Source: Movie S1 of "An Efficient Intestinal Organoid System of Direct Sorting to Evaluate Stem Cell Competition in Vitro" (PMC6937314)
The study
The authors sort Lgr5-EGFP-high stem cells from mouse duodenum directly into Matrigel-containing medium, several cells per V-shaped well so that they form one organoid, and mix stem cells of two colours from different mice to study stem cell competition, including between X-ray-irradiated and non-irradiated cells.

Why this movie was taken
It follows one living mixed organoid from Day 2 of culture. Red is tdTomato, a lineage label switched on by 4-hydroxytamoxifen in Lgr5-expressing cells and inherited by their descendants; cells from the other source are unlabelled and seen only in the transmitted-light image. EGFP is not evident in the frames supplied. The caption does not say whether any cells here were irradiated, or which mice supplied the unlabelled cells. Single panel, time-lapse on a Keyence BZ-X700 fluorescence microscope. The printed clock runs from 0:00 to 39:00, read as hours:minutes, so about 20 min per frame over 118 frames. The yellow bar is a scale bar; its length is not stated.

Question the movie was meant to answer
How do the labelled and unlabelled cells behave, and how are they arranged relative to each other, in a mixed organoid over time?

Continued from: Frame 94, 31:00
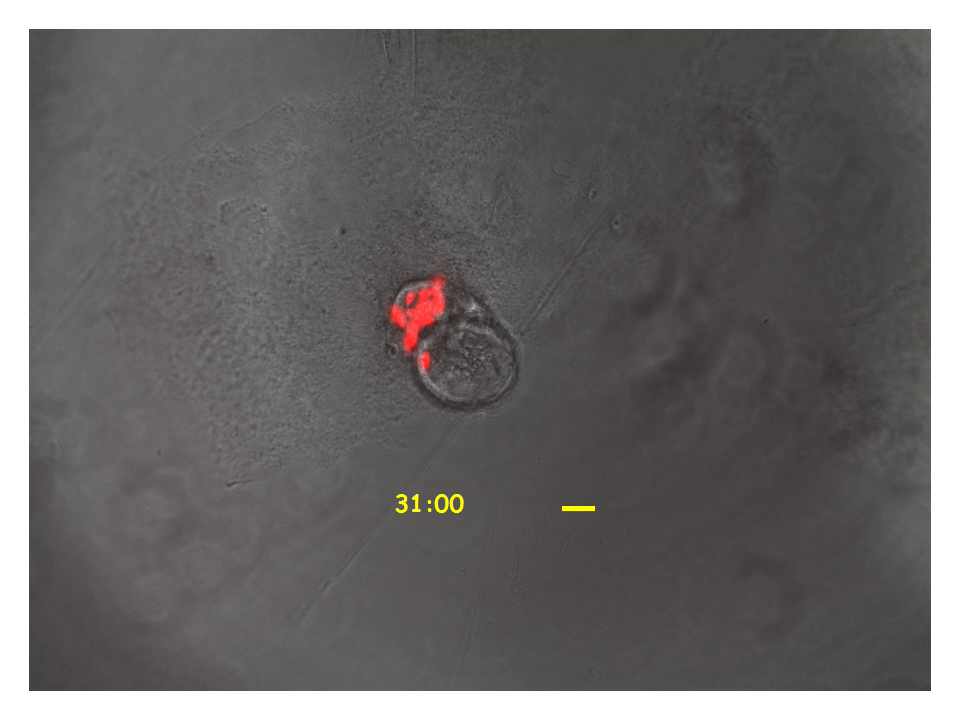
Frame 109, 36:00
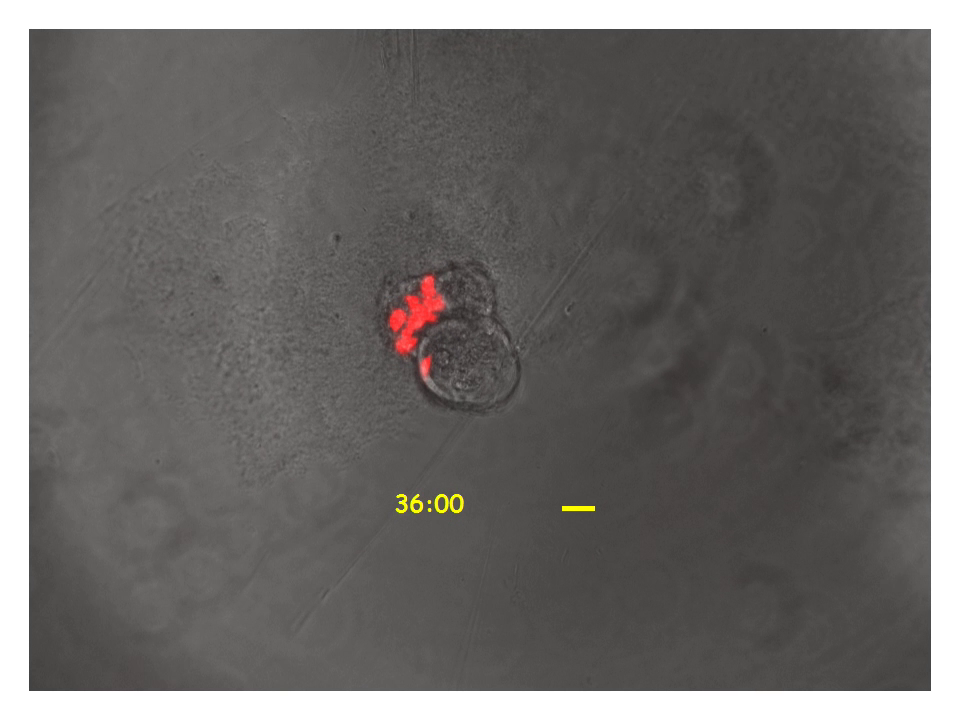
The unlabelled upper tissue is swelling into a second rounded compartment. At 31:00 it is a low, dark shoulder beside the labelled cells; from about 32:00 it rises, by 33:20 it already stands as a rounded lobe, and by 36:00 it is a granular dome with a sharp notch where it meets the cyst. Its own lumen is probably filling, with cell addition a possible contributor. A crypt-like bud is possible but unproven without Paneth or stem-cell markers. The cyst keeps nearly the same size and an intact curved partition, so it is not visibly emptying into the dome.

The tdTomato-labelled mass reshapes into a knobbly diagonal band between the dome and the flank, and its area grows by a little over a tenth in five hours, a pace that slow division could supply. By 36:00 unlabelled-looking tissue also shows more plainly outside it; this last change is abrupt, so tilt or focus probably contributes. The separate spot keeps its place in the cyst wall for five hours, tapering along the curve, which strengthens the case for stable integration. The upper swelling is largely unlabelled, but swelling alone does not show clonal advantage.

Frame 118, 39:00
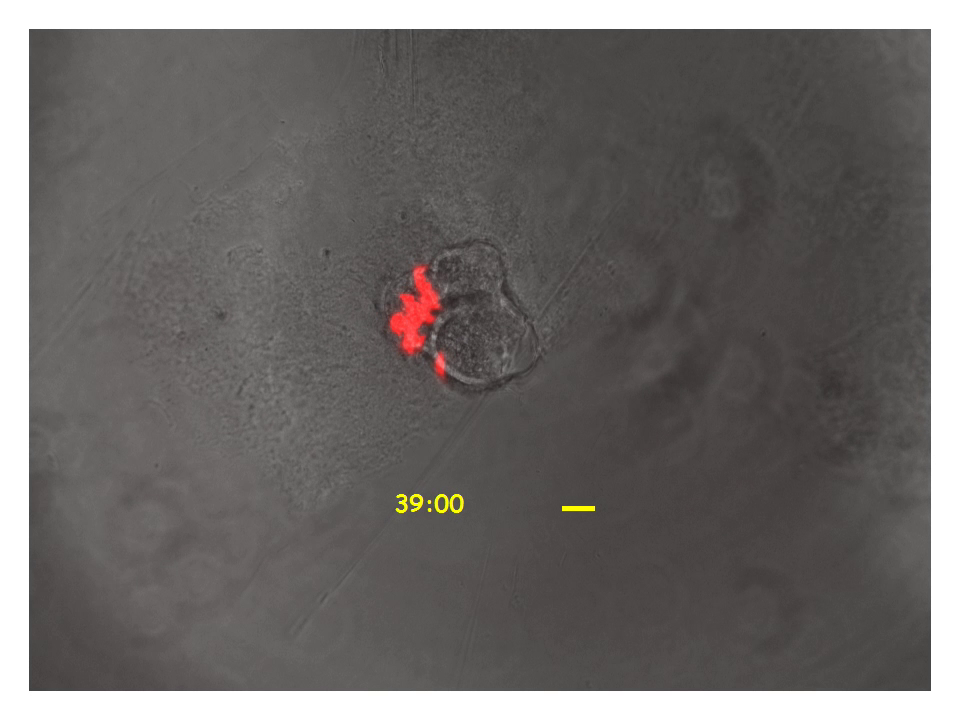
The unlabelled epithelium is changing shape rather than simply inflating. The upper dome becomes rounder and thinner-walled, consistent with continued lumen filling, while the cyst's far side bulges into a blunt corner. This corner begins at 36:40, and by 39:00 a clear crescent separates a rounded inner contour from the outer wall. It may be a new outpocketing, a fold, or packed luminal contents drawing away from the wall; a crypt bud cannot be assigned by shape alone. The partition remains dark near the labelled cells but is faint farther across, and the far-side notch has opened out, so the cavities may partly connect or merely overlap.

The tdTomato-labelled family tightens into one jagged band, with no convincing expansion. Unlabelled-looking tissue outside it persists, making it less likely to be a brief focus effect, and the separate wall spot remains too. By the movie's end both families coexist as patches with limited mixing, and neither has visibly displaced the other.

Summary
Lgr5-high stem cells and their descendants form a sealed epithelium. Known work shows that ion-driven fluid entry expands its lumen, while division supplies wall cells; tdTomato records ancestry. At 0:00 the aggregate is compact, with labelled cells in two patches on one flank. The large unlabelled lobe inflates into a thin-walled cyst by about 5:20, crinkles at 9:40 as the organoid turns slightly, refills by 12:40, and enlarges until about 22:40. Between 24:20 and 29:20 the lobes reorganise, labelled cells form an arm and then a mosaic, and a small labelled patch appears in the cyst wall. After 27:00 the whole organoid also travels more than half its own width and turns, while the matrix stays nearly still. An upper, largely unlabelled dome swells from about 32:00, and a crescent lies at the cyst's far side by 39:00.

Labelled area grows about threefold. It is nearly flat until about 14:00, then rises to the end, with a doubling time near 22 hours between 14:00 and 25:00. That pace fits cell division, since cycles longer than 30 hours are rare in growing mouse intestinal organoids (PMC9708068). The steeper rise from about 25:00 to 30:30 is too fast for division alone and coincides with rearrangement and turning.

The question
The movie answers partly. Labelled and unlabelled cells share one organoid and remain mostly in adjoining patches, with limited mixing: the flank groups at 0:00 and 12:40, the arm at 26:00, the mosaic and wall spot at 29:20, and the band with its persistent spot at 39:00 show this. Both populations persist. Whole-organoid area grows nearly fourfold, and the labelled share falls from about a fifth at 0:00 to about an eighth at 22:40 as the unlabelled cyst inflates, then returns to about a sixth to a fifth from 29:20 on. Lumen inflation and viewing angle make area a poor proxy for cell number, so this is not a loss and recovery of cells. The movie cannot show who wins: unlabelled origin is uncertain, irradiation status is unknown, and there is one organoid, without cell counts or resolved divisions and deaths.

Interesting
1. The cyst slackens and refills between 8:40 and 12:40. A transient leak that reseals is plausible (low to moderate confidence; the organoid also turned and the focus changed). Luminal dextran, a membrane marker and CFTR inhibition could separate leakage from altered secretion and from tilt.

2. The cyst and dome remain at least partly divided, most clearly at 29:20, while their connection at 39:00 is uncertain. In other epithelial organoids, multiple lumens tend to fuse into one (PMC12238380), so separate lumens here could hold different pressures and delay mixing between families (low to moderate confidence). Confocal imaging with apical actin and ZO-1, plus dye injection into one cavity, would test this.

3. The labelled wall spot stays apart from the main family from about 28:40 to 39:00. One or a few cells may have integrated stably among unlabelled neighbours (moderate confidence in persistence, low in how they arrived). Neighbours wedging between daughters at division, known from other intestinal organoids (PMC6023609), is one route; about 30% of sisters separated in one study (PMC5702049), which would leave most of a family together, as seen here. Nuclear labels and three-dimensional tracking would reveal migration, division or earlier residence; Lgr5, lysozyme and differentiation markers would show whether these cells remain stem cells.

